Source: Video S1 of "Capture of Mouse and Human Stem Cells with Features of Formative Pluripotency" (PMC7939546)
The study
The authors dissect epiblasts from early post-implantation mouse embryos and test how they behave in defined medium with little growth factor stimulation, asking whether a stage between naive embryonic stem cells and primed epiblast stem cells can be kept in culture.

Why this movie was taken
It is part of the basic description of the culture procedure. A single mouse epiblast at embryonic day 5.5, separated from extraembryonic tissue, is plated intact on fibronectin in serum-free, feeder-free N2B27 medium with low activin A (3 ng/ml) and the Wnt pathway inhibitor XAV939 (called AloX), under 5% oxygen. One panel, phase contrast, 10x objective, greyscale; no fluorescence is shown. The printed sample name is "o4-gfp"; the paper does not explain it for this movie. Printed rounds and clock imply one image every 15 min; the usable frames run from 0 to 35 h. A small scale mark at lower left is labelled 010um.

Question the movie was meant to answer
What does an isolated E5.5 epiblast do, in shape, size and attachment, during its first period in this medium?

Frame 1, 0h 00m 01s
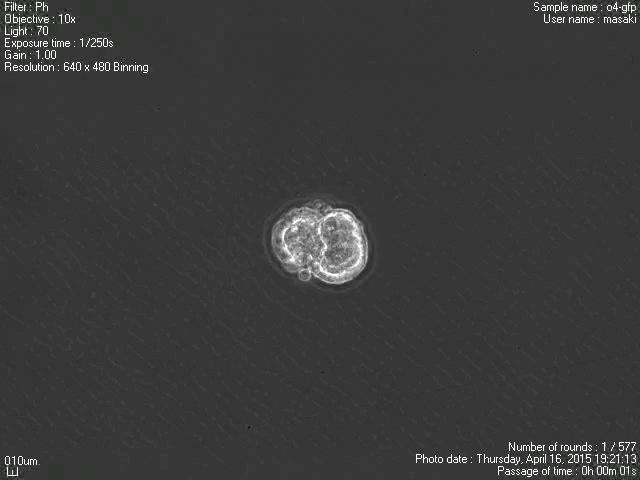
The epiblast is the founder tissue of the embryo proper. At E5.5 it is normally a cup of polarised epithelial cells, joined by E-cadherin, with apical faces lining the proamniotic cavity and basal faces on a laminin-rich basement membrane shared with visceral endoderm. In the embryo, Nodal sustains its pluripotency, while BMP, Wnt and Nodal signals exchanged with extraembryonic tissue pattern it toward gastrulation. Here those neighbours are gone: low activin A supplies modest SMAD2/3 signalling in Nodal's place, XAV939 stabilises AXIN and so damps β-catenin-driven differentiation, and fibronectin offers integrins a new substrate. The test is whether the cells survive, attach and grow with so little stimulation.

At plating the explant is still a compact, cohesive piece of tissue, roughly 80–90 µm across by the scale mark. Its rounded, phase-bright margin carries a halo and shows no lamellipodia, so the cells have not visibly spread on fibronectin. A cleft divides it into two lobes, probably the cup folded or contracted after dissection, and the bright arc inside one lobe may mark an epithelial surface; phase contrast cannot confirm a cavity. Small round bodies at both ends of the cleft are probably cells or blebs damaged during isolation.

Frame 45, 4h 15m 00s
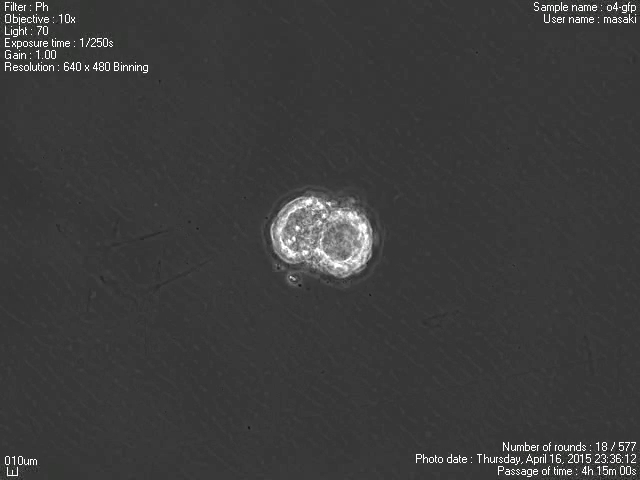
The epiblast is rounding up and repacking, but it has not yet spread. Within about 1.5 h the bean-shaped lobe becomes nearly circular, with a thick bright rim around a darker centre. The other lobe rounds up more slowly, and the pair pivots slightly while the cleft persists. Overall size hardly changes, so there is no clear growth. Cortical actomyosin tension and cadherin adhesion probably minimise the exposed surface as the cut tissue recovers. The rim could be epithelium around a lumen, or simply the thickness of a solid dome.

No lamellipodia cross the smooth, haloed margin, so any integrin contacts with fibronectin are too weak to flatten the tissue. The pivoting fits loose attachment, though fluid movement could contribute.

The pale body beside the cleft shrinks into a bright bead by 1.5 h and later breaks down, supporting its reading as a dying cell. Bright granules in the slower lobe may be further dying cells or trapped debris, but most of the tissue remains cohesive.

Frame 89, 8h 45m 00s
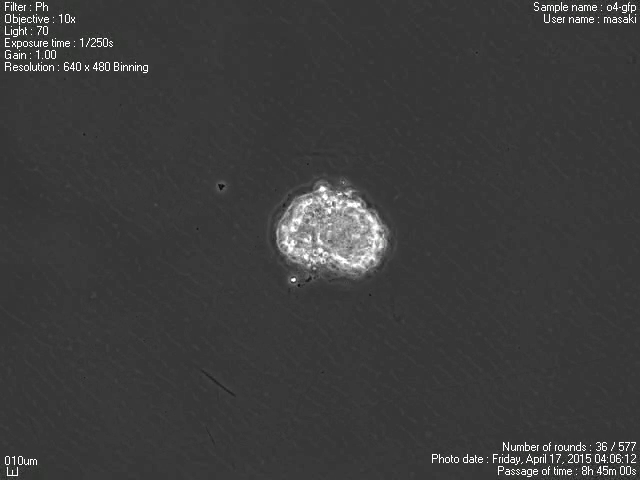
The two lobes are coalescing into one tissue mass. The outer notch on one side has mostly filled by about 5h 45m, while the opposite notch becomes shallower but persists. The internal boundary fades more slowly and is only faint by 8h 45m. Cadherin adhesion and cortical tension probably drive this, as in other aggregates whose cells exchange neighbours to reduce exposed surface. If the lobes were one folded cup, however, the cup may simply be reopening or repacking.

The footprint widens by roughly a tenth. That could be growth or slight flattening onto fibronectin, and no divisions can be resolved. The margin becomes knobbly as individual cells bulge, yet it keeps its halo and shows no lamellipodia, so spreading has still not clearly begun.

Small bright bodies gather at both ends of the seam from about 7h, and some protrude beyond the margin by the end. They are probably dying cells or fragments being expelled as the tissue repacks, though living blebs are possible. The loss appears limited, as the mass stays cohesive.

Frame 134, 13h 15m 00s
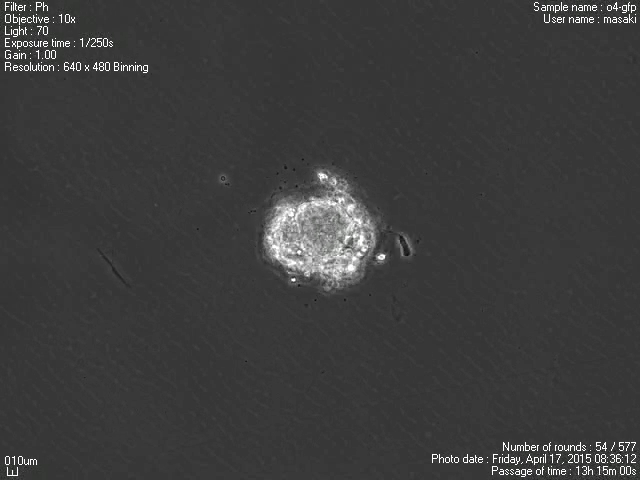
The epiblast is still weakly anchored, and it turns as one body while its cells stay joined. Up to about 10h 15m it holds its orientation, then within 45 min it swings through roughly a quarter-turn. The notch, both lobes and the surface bodies are carried round together, while the bead beside the tissue stays put on the dish. Turning continues more slowly to about 12h 30m. Uneven integrin contacts and cell traction could drive this, as could fluid movement or one contact giving way. The turn shows that any contacts with fibronectin are still too weak to hold the tissue.

The first flattened cell appears outside the mass at 12h 45m, dark and tapered, about 15–20 µm from the margin. By 13h a thin strand points from it back to the tissue, so it probably crawled out of the explant, although its exit falls between two images. At least one cell can therefore already grip the substrate that the tissue as a whole does not hold.

The two lobes become harder to distinguish, and a rounded central domain now lies within a thick, granular outer zone. This fits repacking of the epithelium, though a lumen remains unproven. Round bodies collect at the surface, and a small cluster projects from one side, probably loosely held or dying cells. The footprint widens by only about 15%, partly because of that cluster. Parts of the margin look rougher and less haloed, possibly early adhesion, but no lamellipodia are resolved on the mass itself.

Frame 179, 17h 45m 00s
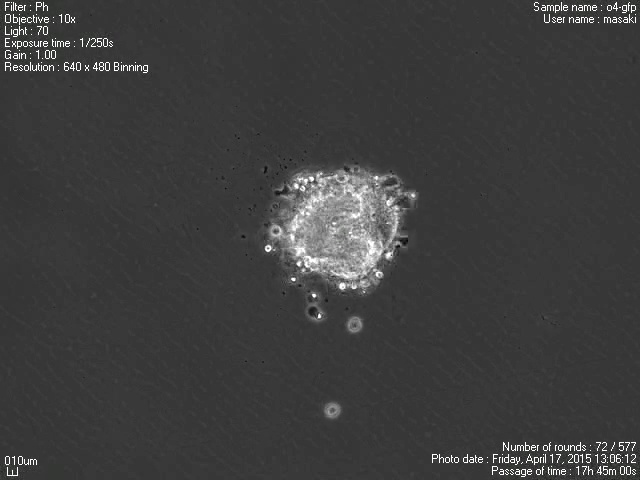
The tissue starts to flatten gradually, while single cells leave it and crawl over the substrate. The dark, flattened cell that appeared at 12h 45m skirts the mass and covers roughly 70 µm between 13h 15m and 14h, stops by about 14h 45m, and rounds up in place between 16h 15m and 17h 45m. A second, elongated cell leaves at about 16h, travels roughly 100 µm in an hour and is round by 17h 15m. Their tapered shape and travel fit integrin and actin-based migration; rounding that follows a halt and lasts without visible division suggests lost adhesion or death more than mitosis. These could be contaminating visceral endoderm or epiblast cells leaving the epithelium; morphology cannot decide.

The footprint hardly grows until about 15h, then expands by roughly a third by 17h 45m even when thin processes and shed cells are left out. Over the same hours the central domain widens, the granular outer zone thins and breaks into round bodies, and dark, flattened cells appear at several points of the rim. The cells there are probably gaining their first integrin contacts while looser or dying cells are shed, although repacking could add to the change. The core shifts about 20 µm past a stationary bead, so the tissue is still mobile as it begins to attach.

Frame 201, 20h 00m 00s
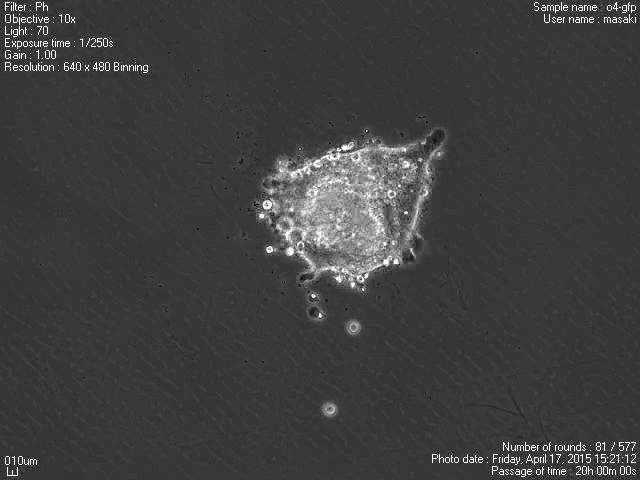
The epiblast now spreads faster on fibronectin, as a connected tissue. By 18h, short, flat, phase-dark protrusions reach out around much of the margin. One thin process about 25 µm long appears at 18h 30m but is gone by 18h 45m, so some contacts are transient. From then on, neighbouring protrusions at one corner keep advancing and resolve into a single broad tip by 20h. Between such corners the edges become straight or concave, as expected if integrin adhesions hold the corners while contractile actomyosin, coupled through cell junctions, pulls the edge taut.

The footprint grows by roughly half in just over two hours, mostly on the leading side. That is too fast for proliferation alone, so flattening must account for most of it. The granular core persists but its border softens, probably as cells feed into the thinner skirt. Round bodies stay at the margin or over the skirt, probably dead or loosely attached cells.

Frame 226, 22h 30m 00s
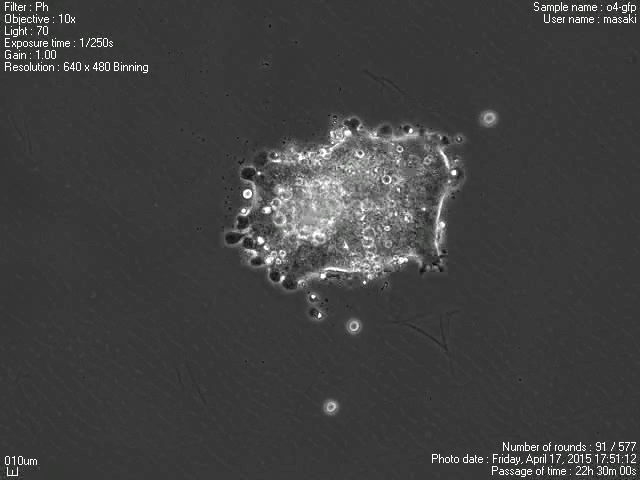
The epiblast is continuing to flatten, now gaining ground on several sides. Its footprint grows by roughly another half in 2.5 h, again too fast for division alone. The thick core loses its sharp border after about 21h and shrinks into an off-centre mound, so cells are probably moving from a stacked dome into a thinner epithelium. A persisting multilayer remains possible.

Blunt, dark protrusions multiply along the side opposite the former tip, many of them probably single cells pushing out by actin polymerisation and gripping fibronectin. Bright, concave edges between anchored corners still suggest actomyosin tension carried across cell junctions.

The broad tip I took for a coordinated advance was probably a loosely joined cell: it separates between 21h and 21h30, is still elongated at 22h, and is round by 22h30. The corner behind it recoils little, so other adhesions hold the sheet. Like earlier escapees, this cell may be losing adhesion, though mitotic rounding is possible. Round bodies over the tissue may be dying cells or vesicles, yet cohesion persists.

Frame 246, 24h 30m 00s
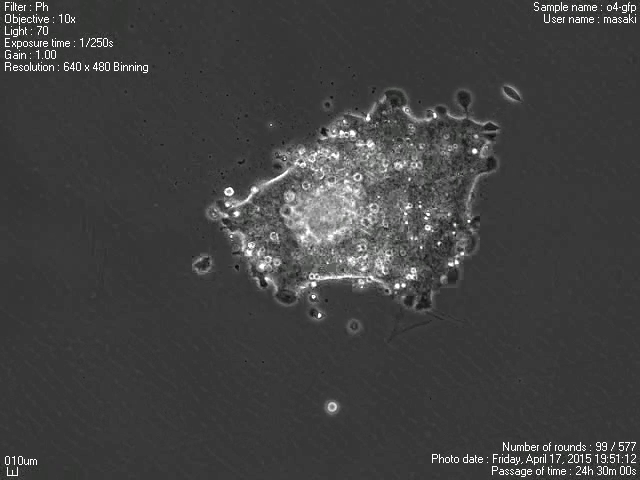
The epiblast sheet keeps flattening, and its cells can now be seen to divide in this medium. The escaped cell that was round at 22h30 is dumbbell-shaped at 23h and two tapered cells by 23h30. Its rounding was therefore mitotic, not the loss of adhesion I favoured. One daughter moves back and touches the sheet's corner by about 23h45, remaining there at 24h30, so it may re-establish cadherin contacts; its sister stays free.

The footprint grows by about 40%, still mainly through spreading. Cells push blunt protrusions outward on several sides. Along one flank, a broad protrusion at 23h gives way to a long, taut edge by 23h30, as if anchorage failed and actomyosin tension straightened it. A tip cell breaks away nearby and becomes compact and irregular by 24h30.

The central mound stays rounded and changes little, so flattening is incomplete. A long-stationary round cell outside loses its phase brightness by 24h30, probably through death.

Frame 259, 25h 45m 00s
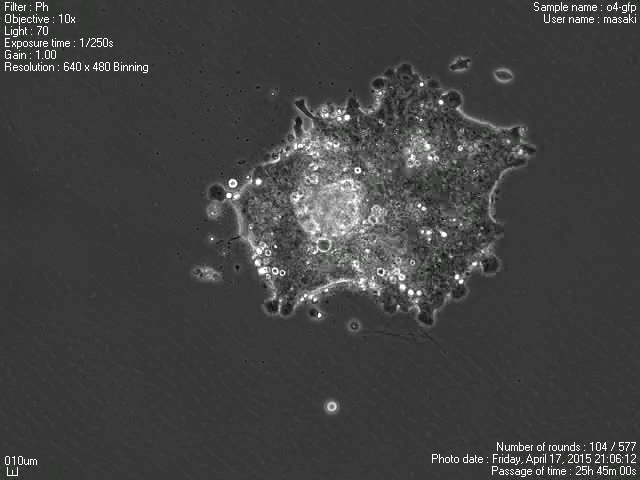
The epiblast keeps spreading by losing anchors at some places while making new ones at others. Its footprint grows by roughly a quarter in 75 min, still faster than division alone would explain. The long, taut flank stays straight until 24h45. From 25h, slender, dark processes push out beside and then along it, breaking it into short, scalloped stretches by 25h30. Cells there are probably rebuilding integrin contacts where actomyosin tension had been pulling the edge straight. At the neighbouring corner the sheet instead draws back, leaving a concave edge by 25h15 and a dark cell just outside it, as expected if adhesion failed locally.

On the far side, a cell hangs on a tether that lengthens and thins from 24h30 to 25h, to about 30 µm. By 25h15 the tether has parted and only a short tail trails the cell, which is elongated by 25h30, so junctions to edge cells can still give way under traction. The corner contacted by the returning daughter keeps advancing, but I can no longer distinguish that cell.

The thick mound persists with a fairly sharp border, so spreading comes mainly from the thinner sheet.

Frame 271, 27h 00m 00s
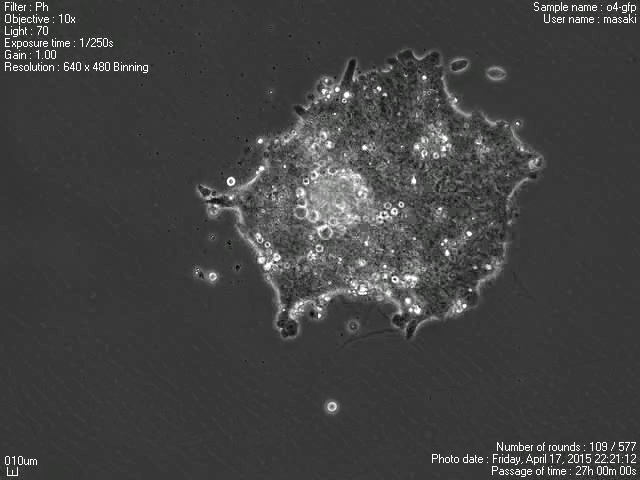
The epiblast sheet is now filling in its edges more than throwing out new corners, and its advance is slowing. Its footprint grows by only about an eighth in 75 min, so the rate no longer separates spreading from proliferation. Knob-like cells along the flank farthest from the mound merge into a smoother front, and the concave stretch beside them moves outward. Probably cells between the anchors gain their own integrin contacts while staying joined. The concave edge on the lower flank is still arched.

Anchors still turn over. One slender process shortens by 26h45 while its neighbour extends about 25 µm. At the corner that had drawn back, the dark cell outside elongates at 26h15, and dark processes bridge it to the sheet by 27h, so that loss of contact appears reversible.

The mound keeps its size but becomes ringed with round bodies, possibly rounded or extruded cells, or vesicles. An isolated cell outside shrinks to a bright bead with fragments, consistent with death.

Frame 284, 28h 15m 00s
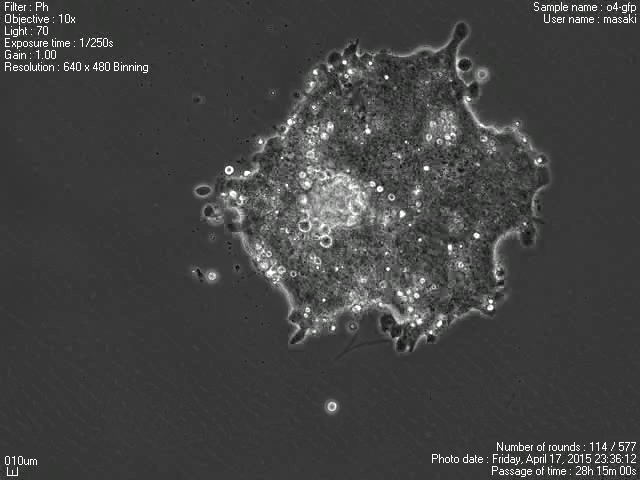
The epiblast sheet keeps expanding, but unevenly: cells on most flanks push outward while a few stretches of edge stand still. Its footprint grows by nearly a fifth in 75 min, at least as fast as in the previous interval, so spreading has not stalled. The lower arch I described as still concave fills outward by about 15 µm, mostly by 27h30, and the bay near the two free cells also moves outward. These edges probably gain new integrin contacts. On the opposite flank a notch appears from about 27h45. Its floor draws back by only about 10 µm, while the dark cells just beside it advance by about 30 µm, so it forms mainly by unequal advance. Actomyosin tension along the floor may be what holds that stretch back.

One corner extends a long process from 27h30 while the nearby slender one shortens only near 28h. At the retracted corner, a cell that bridged to the sheet is free again by 27h15, so that reattachment was transient. The free sister of the earlier division rounds up by 28h, which could be another mitosis or lost adhesion.

The mound shrinks slightly and fewer round bodies ring it, perhaps through dispersal or breakdown, but flattening remains incomplete.

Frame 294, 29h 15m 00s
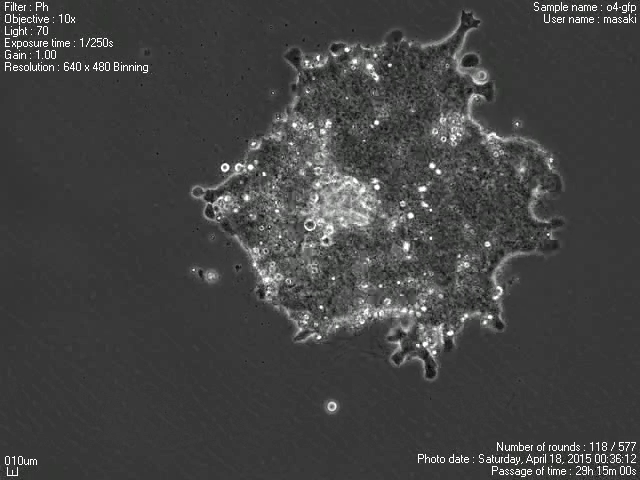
The epiblast sheet is reaching out through its corner cells while the edges between them lag, so its outline grows spikier even as its footprint gains another tenth in an hour. On the lower flank, the dark cells beside the arch push out several finger-like protrusions from 28h30, which become a branched cluster about 25 µm further out. Beside the deep notch, a corner splits into two advancing prongs, and a second bay deepens next to it late in the hour. Actin-driven protrusion and new integrin contacts probably move these tips, while junction-coupled actomyosin restrains the edges between.

The longest process forks at its tip by 28h45, perhaps as its leading end tests several anchorage points. At the formerly retracted corner, the sheet advances to the two outlying cells from 28h45 and fills much of the gap. They appear joined again, though contact here has failed before.

The free daughter that rounded by 28h is still round beside the long process. It has not divided after more than an hour, longer than its mother stayed round before dividing, so lost adhesion is becoming more likely than mitosis. The mound changes little, so the stacked core is not feeding noticeably into the sheet.

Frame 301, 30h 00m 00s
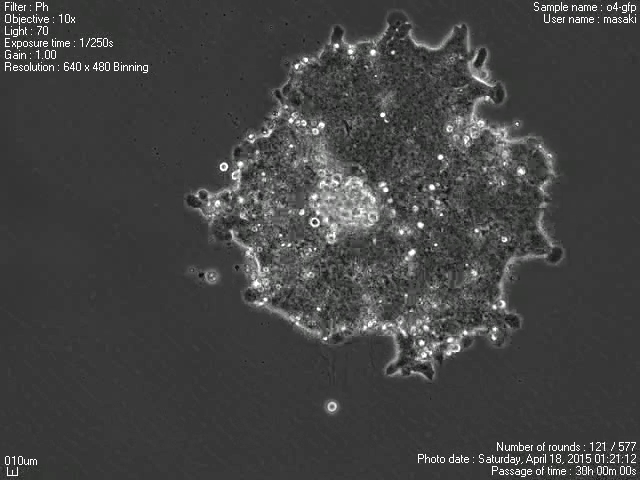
The epiblast sheet is now filling the gaps between its corner cells, partly reversing the spikier outline I described at 29h15, and its footprint grows by nearly a tenth in 45 min. The younger bay beside the deep notch fills by 29h45, leaving a nearly straight edge. One of the two prongs flanking it is no longer distinct, while the other remains as a blunt, rounded tip. In the branched cluster, the fingers draw together into one broad lobe with taut edges, and the arch beside it moves outward by roughly 15 µm. Junctions probably keep neighbouring cells joined as they gain new integrin contacts and the gaps between tips close.

Anchors still turn over. The long forked process shortens and thickens, one old corner withdraws by 29h45, and two blunt protrusions extend between them. The sheet's contact with the two outlying cells has held. Beside the shortening process, the dark cell that broke its tether earlier becomes elongated by 29h45. The bright daughter cell next to it stays round and undivided two hours after rounding, so it has more likely lost adhesion than entered mitosis.

The mound becomes more compact and sharply rimmed, with no sign that its cells are thinning into the sheet.

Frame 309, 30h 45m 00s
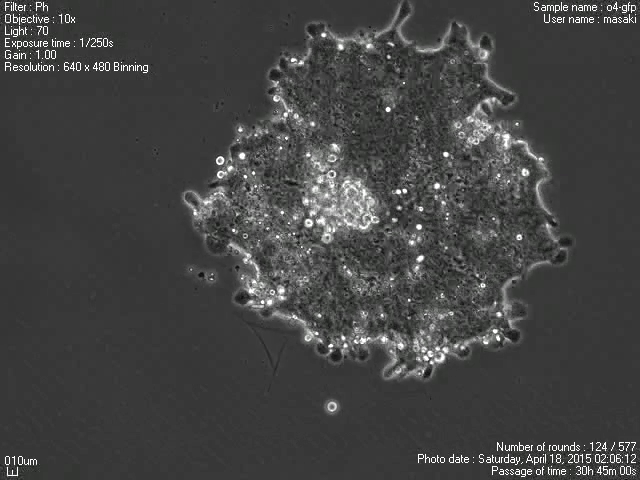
The epiblast sheet keeps closing the gaps between its anchors by sending out many short protrusions, and its footprint grows by a further 8% in 45 min. On the lower flank, two or three blunt, dark knobs emerge beside the arch from 30h30. By 30h45 the edge there has moved out enough for the arch to be largely filled, leaving the branched cluster projecting only a little. Edge cells are probably protruding by actin polymerisation and gaining integrin contacts beside neighbours already anchored.

Elsewhere one broad corner extends a slender process of roughly 20 µm, all after 30h30, and a rounded corner becomes two-tipped as its adjoining bay grows shallower. The corner containing the formerly outlying cells stays joined and broadens.

The mound is loosening rather than compacting further, as I suggested at 30h00. Round bodies spread from one side from 30h30 and the bright core narrows. They may be extruded or dying cells, or vesicles; this alone does not show mound cells entering the sheet.

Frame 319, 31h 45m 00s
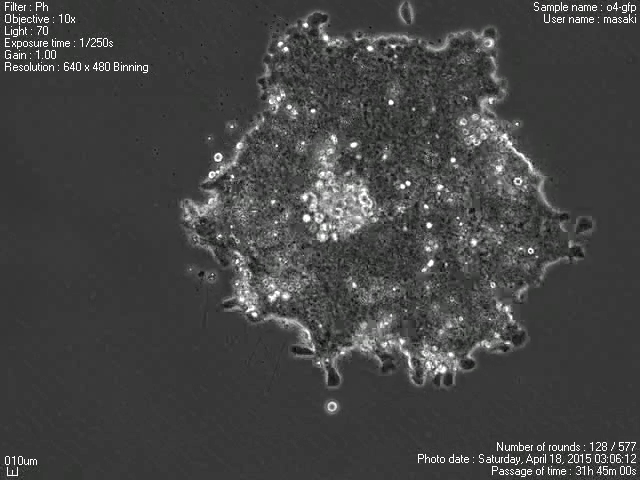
The epiblast sheet is exchanging anchors again while still gaining ground, its footprint growing by about 8% in the hour as new ground covered outweighs ground lost roughly fourfold. A slender process at the edge farthest from the branched cluster becomes a separate, diamond-shaped cell by 31h, so it was probably a loosely joined migrating cell, not just a protrusion of an anchored one. The peak it left behind flattens into a nearly straight edge, as expected if junction-coupled actomyosin tension draws in a margin that has lost its anchor. The free cell remains elongated and has not rounded up.

Elsewhere, one knob on the lower flank lengthens into a stalk of about 20 µm, mostly by 31h15, and the corner nearest the deep bay advances as two tips. By 31h45 one tip is barely connected and may detach next. Several blunt protrusions on other flanks retract.

The mound loses its compact, sharply rimmed core and becomes a more even cluster of round bodies of similar overall width. This continues the loosening seen at 30h45. These are probably extruded or dying cells, or vesicles, and cell entry into the sheet remains unproven.

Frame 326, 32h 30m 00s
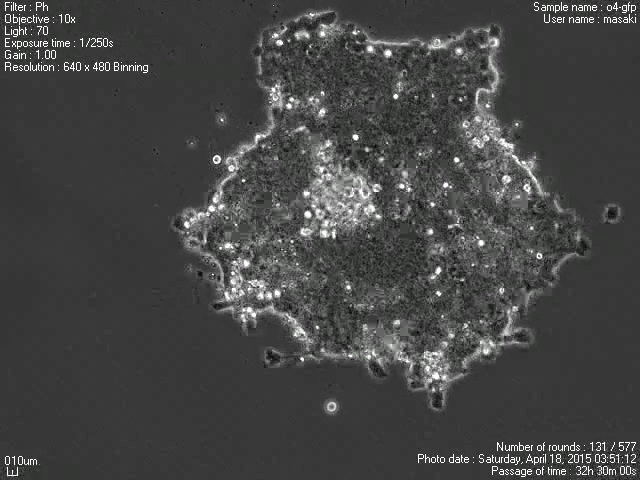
The epiblast sheet's expansion now slows sharply: its footprint gains only about 2% in 45 min, because edge cells are shed and edges draw in nearly as fast as new ones advance. The barely connected tip I flagged at 31h45 draws out into a stalk by 32h, hangs on a thin tether at 32h15, and is a separate, more compact cell by 32h30, so traction at its front probably outlasted its cadherin junctions. The earlier diamond-shaped escapee has moved out of view, consistent with continued crawling.

On the lower flank, a short, dark cell stretches outward by about 25 µm on a lengthening stalk, while the neighbouring stalk retracts by 32h30 and the adjoining arch fills to a nearly straight edge. Nearby, several knobs give way to one advancing tip, probably as newer integrin contacts take over the load.

On the opposite side, both flanks of the broad lobe draw inward, forming a waist, as actomyosin tension across junctions could do. A bright line inside it from 32h15 may be a fold or cell boundary. The mound changes little.

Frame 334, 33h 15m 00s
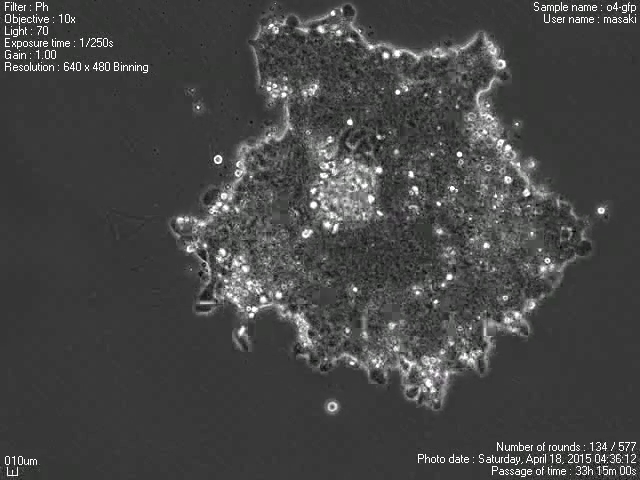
The epiblast sheet is swapping its long, isolated anchors for many short ones, with almost no net gain in footprint. The 25 µm stalk on the lower flank is gone by 32h45. By 33h15 the lower margin carries several short, blunt, dark protrusions, and the narrow lowest tip has become a broad, square-ended lobe. Edge cells probably form new integrin contacts side by side, sharing the load. Farther along, a dark cell draws out from 32h45 and hangs almost free by 33h15, so junctions there are probably failing again.

The waist of the opposite lobe deepens by about 12 µm on one side and its top edge bows inward, consistent with actomyosin tension between the corners.

The cell released at 32h30 shrinks to a small, bright body by 32h45 and stays so, more like death than mitosis.

The bright line I noted in the lobe is gone by 32h45. Dark, curved outlines then persist beside the mound, perhaps folded sheet or flattened cells, as the mound becomes slightly narrower. They do not yet show mound cells entering the sheet.

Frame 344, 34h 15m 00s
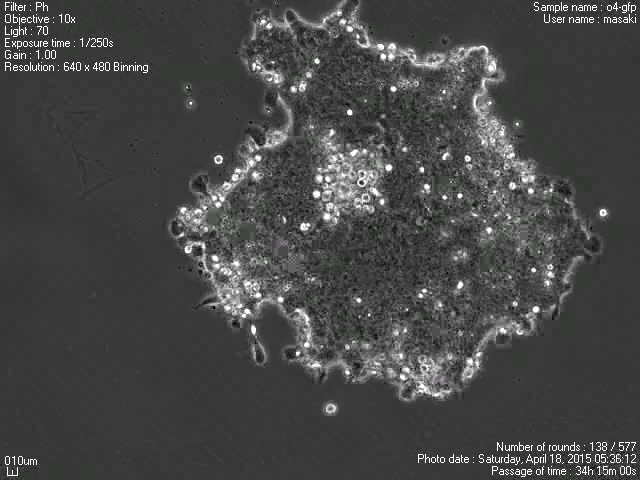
The epiblast sheet is again concentrating its hold at fewer anchors, so the many short anchors I described along the lower margin at 33h15 were short-lived. Most of those knobs draw in, and the square-ended lobe shortens by roughly 10–15 µm and broadens. Smooth concave bays form on either side, as expected where junction-coupled actomyosin tension outweighs integrin grip. A dark edge cell projects at the mouth of one bay from 33h30, and the nearly free cell stretches away from the sheet, trailing a bright bead.

On the opposite lobe, one corner draws back by about 10 µm. The taut side edge bulges out from about 33h45 while the waist below stays drawn in. Footprint rises by only about 4% in the hour, although the tip of this lobe now reaches beyond the field, so a little spreading there goes unseen.

The mound resolves into separate round, ring-like bodies without narrowing further, which suggests rounded or dying cells or vesicles rather than cells thinning into the sheet.

